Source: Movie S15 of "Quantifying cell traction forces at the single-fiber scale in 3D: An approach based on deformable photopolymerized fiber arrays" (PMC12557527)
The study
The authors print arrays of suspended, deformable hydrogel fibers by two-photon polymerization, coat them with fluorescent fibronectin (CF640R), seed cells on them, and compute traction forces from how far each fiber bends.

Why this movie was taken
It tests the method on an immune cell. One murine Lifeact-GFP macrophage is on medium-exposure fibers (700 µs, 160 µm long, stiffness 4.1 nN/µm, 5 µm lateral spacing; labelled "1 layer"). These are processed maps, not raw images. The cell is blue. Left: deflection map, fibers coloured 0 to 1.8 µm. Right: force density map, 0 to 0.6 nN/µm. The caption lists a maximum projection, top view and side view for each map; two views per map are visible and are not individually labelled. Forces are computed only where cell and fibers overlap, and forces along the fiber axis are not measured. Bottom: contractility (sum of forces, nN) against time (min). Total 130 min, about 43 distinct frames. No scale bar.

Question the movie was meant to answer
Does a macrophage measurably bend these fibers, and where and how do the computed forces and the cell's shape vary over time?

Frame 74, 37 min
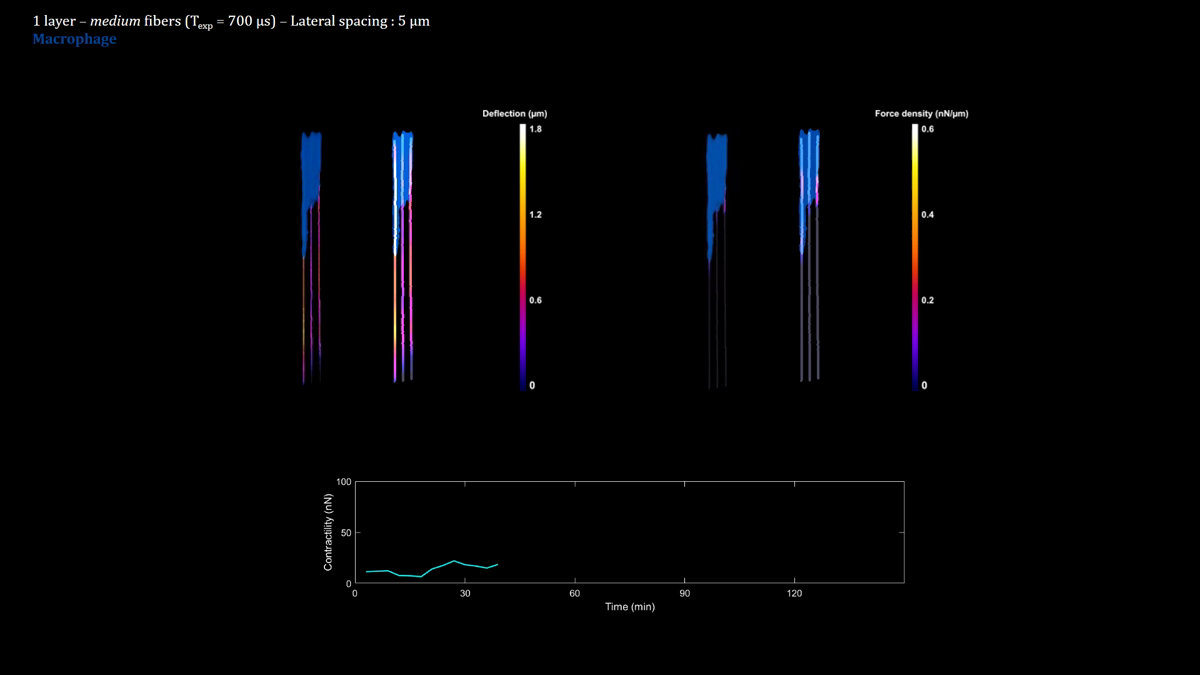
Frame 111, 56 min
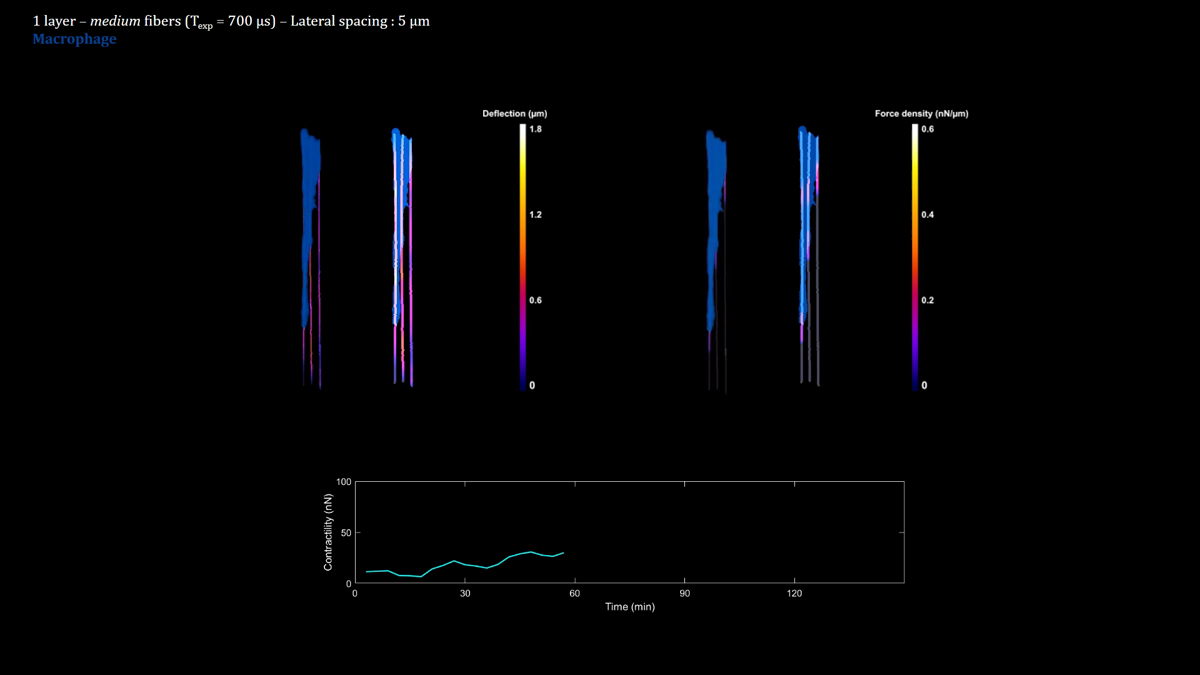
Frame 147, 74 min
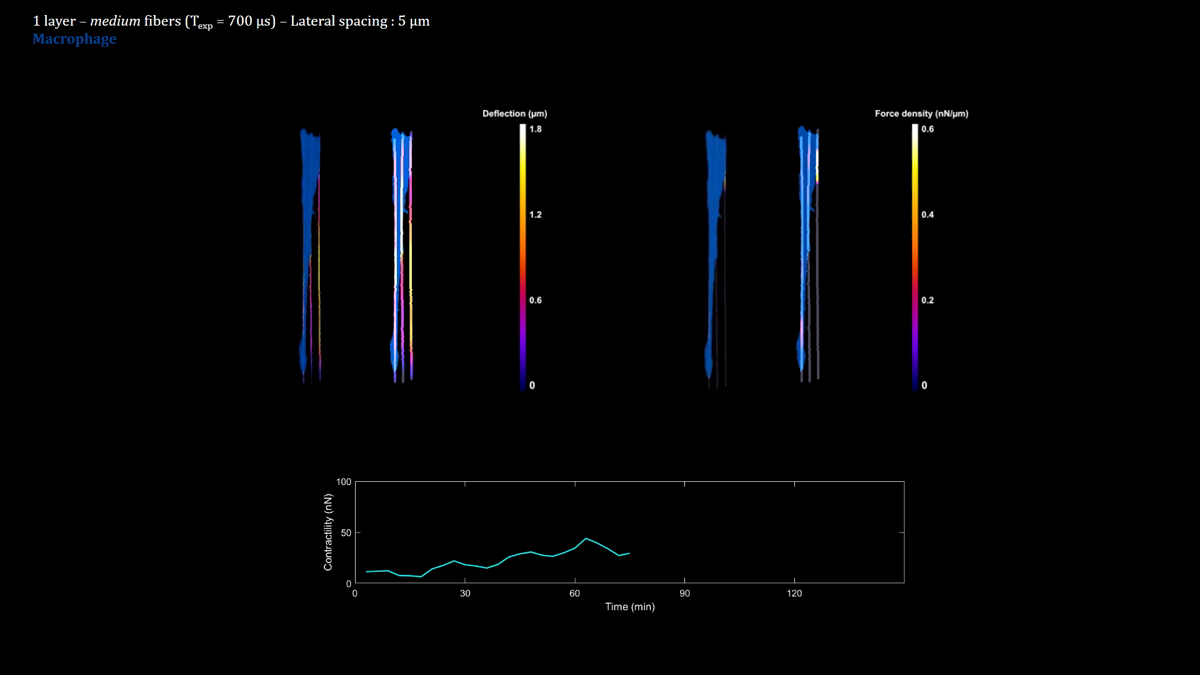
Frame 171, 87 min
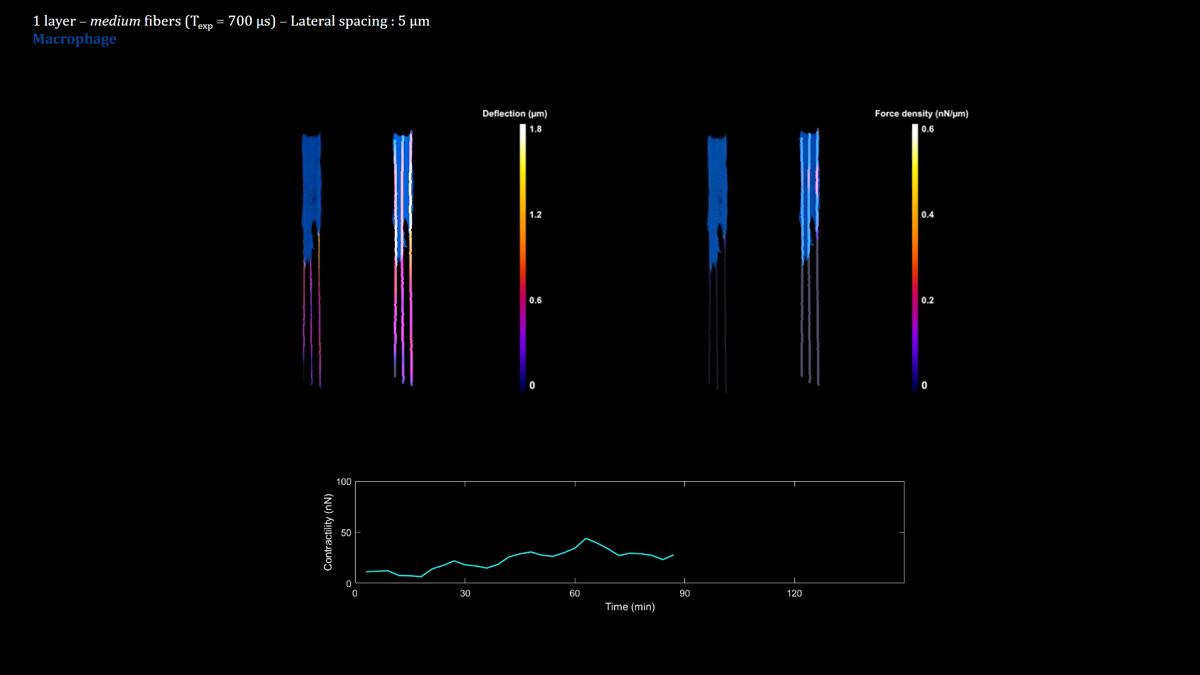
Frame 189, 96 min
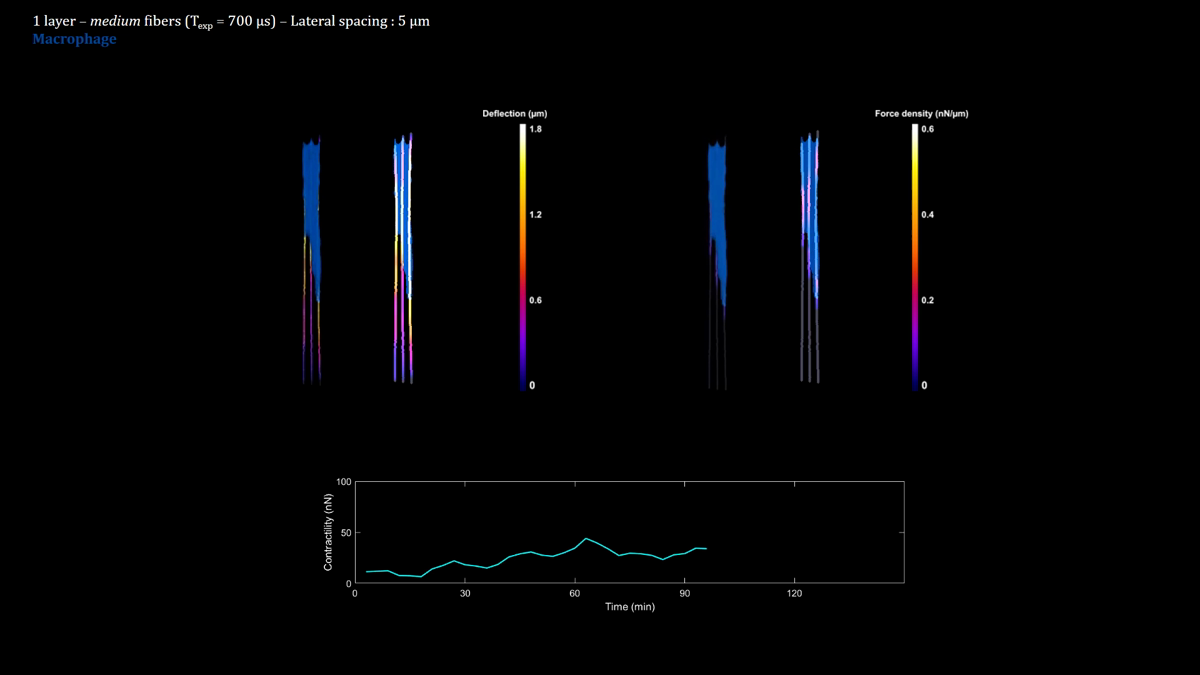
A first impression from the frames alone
The cell pulls sideways on an outer fiber before extending a process along it. Seen: three times, mapped force on an outer fiber comes before or at the start of growth along it. At 22-26 min a short first contact reaches about 0.4-0.6 nN/µm, then a process runs along that fiber from about 28 min. The opposite outer fiber carries a flaring contact from about 41 to 85 min and strong force at 93 min, and hosts the second process from about 87-90 min. At 108-111 min strong force returns on the first fiber, both under the body and at the withdrawn edge, just as regrowth begins. Counter-evidence: strong pulls on the second fiber at 41-48 and 63-74 min are not followed promptly by growth there, so any link is permissive or has a variable lag. Inference: lateral tugging may test a fiber, or strengthen adhesion, before the cell commits a protrusion to it. The notes treat force and extension as loosely coupled overall and do not test this per-fiber order in time.

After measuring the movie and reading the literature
Sideways pull before growth: only a weak tendency
In four macrophages on thin fibers, strong sideways pulls on a fiber were followed by growth along it in 14 of 35 cases, somewhat more than chance, but the link is not shown to be specific to that fiber and one of the three examples first described is mostly within measurement noise.

Tests first. The claim needs (i) force before growth, beyond chance; (ii) on that same fiber; (iii) force above the fiber's background bending. (i) holds weakly, (ii) is not shown, (iii) is doubtful in one example of three and needs raw stacks I do not have.

A cell choosing between parallel fibers might tug one before committing to it. I recovered force and process length per fiber from the coloured maps; the summed force follows the printed curve in shape (r = 0.98).

Example one, the short arm at 21-24 min, cannot show force before contact, because the method allows force only under the cell. Background bending is similar before touch, and the same patch fitted to the untouched fiber yields 2-11 nN, near the mapped 8-10. Near the arm, bending is inside the earlier range at 21 min but slightly above all seven earlier values at 24 min (0.45 v at most 0.33 um), so a small real pull is possible.

Example two is ambiguous. One strong pull comes at 72 min, force is then low while growth starts at about 78-81 min, and it is highest at 90 min, after the process has advanced. Strong peaks at 39 and 45 min were followed by almost no growth; one at 60 min by 0-15 um depending on how the tip is defined.

Example three keeps the stated order: force triples at 102-105 min and the left process regrows from 105-108 min, though bending of the cell-free part falls meanwhile.

In another macrophage (S16), one unused fiber is touched with mapped force and abandoned. Re-touched later, it shows little or no mapped force while the process grows, and strong force follows about 9 min after touchdown. This is one cell, and its coarse colour scale could hide weak force.

Across four cells, 14 of 35 force peaks on fibers not already growing were followed by growth within 9 min, against 23% for time-shifted peaks; this survives correction over the settings tried (p = 0.04). Peaks on other fibers of the same cell lean the same way (14 of 44), and the difference is not significant (p = 0.06). The outer fibers of this cell alone, the original claim, give p = 0.06 with seven peaks. One movie shows nothing, and lagged correlation shows no clear lead.

Seen: a weak tendency for pull to come before growth, in four macrophages. Untested: that the pull tests the fiber or strengthens adhesion. The source paper plots the shape sequence and total contractility; I found no per-fiber timing in what I read. Touching, loading and then using a neighbouring fiber is known in fibroblasts, and fiber tugging by filopodia in endothelial cells.

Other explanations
(a) A real lateral pull on a fiber tests or primes that same fiber, about 15%. For: event 3, 72 min peak, own-fiber 14/35 v other-fiber 14/44. Against: that own-minus-other difference is not significant (0.08, p=0.06). In S16, a touch with about 6-7 nN at 33 min was abandoned, while the re-touch at 54 min gave about 2.6, 0 and 0 nN as the process grew, with 20-31 nN only from 63 min. The zeros were confirmed by a second decoder, but that map runs to 1.8 nN/um so weak force could be missed. Right-fiber touches at about 21-24 and 36 min led nowhere; one looks loaded by eye though both decoders read 0 there.
(b) Whole-cell contractile episodes precede extension on any fiber, about 20%. For: peaks on OTHER fibers also lean the same way (0.32 v 0.24, p=0.06; any-state 0.41 v 0.32, p=0.03). Against: the own-fiber rate is higher.
(c) Force builds after a process has grown and adhered, about 10% as the whole story. For: event 2, S16 left fiber. Against: event 3.
(d) Mask dips concentrate force and rebound as false growth. Against: no excess retraction before peaks (0.12 v 0.17). Not excluded for single events.

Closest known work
Nearest: PMC7374753 (opened, passages): fibroblasts on suspended aligned fibers send lateral twines to a neighbouring fiber, build a lamellum and deflect it as the bridge matures; that fiber can become a new base fiber. Same: touch, force, then use of a parallel fiber. Different: fibroblasts; force follows contact maturation; force threshold there is >=2 um deflection against about 0.4 um in event 1. Left as new: only a weak 9-min lead of force over extension in four macrophages.
PMC4593642 (opened, passages): 3D HUVEC filopodia crawl along and tug fibers, with a model. Same: tugging as probing. Different: collagen gel, endothelial cells.
PMC8942371 (opened, passages): local Rac1 changes precede traction changes and protrusion. Same: temporal ordering. Different: Rac1 leads on a scale of tens of seconds; no fibers in the passages read.
PMC6689027 (abstract only): pulling on filopodial tips sustains their growth.

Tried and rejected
Lagged correlation with total, per-length, tip and body force gave no convincing 0-9 min lead. Contact length from the composite panel was dropped because bright force pixels hide cell colour; the opaque mask in the other view was used instead. The first axis extraction failed, and hand-set axes give correlation, not absolute nN. An 'order reversed' verdict on event 2 was withdrawn because my own peak list contains the 72 min peak. A 'purely noise' verdict on event 1 was withdrawn because of the 24 min local rise. Could not be run: signed deflection null on raw stacks, mixed-stiffness arrays, more cells. S6-S12 (other cell types, 15 min or coarser use) not opened.

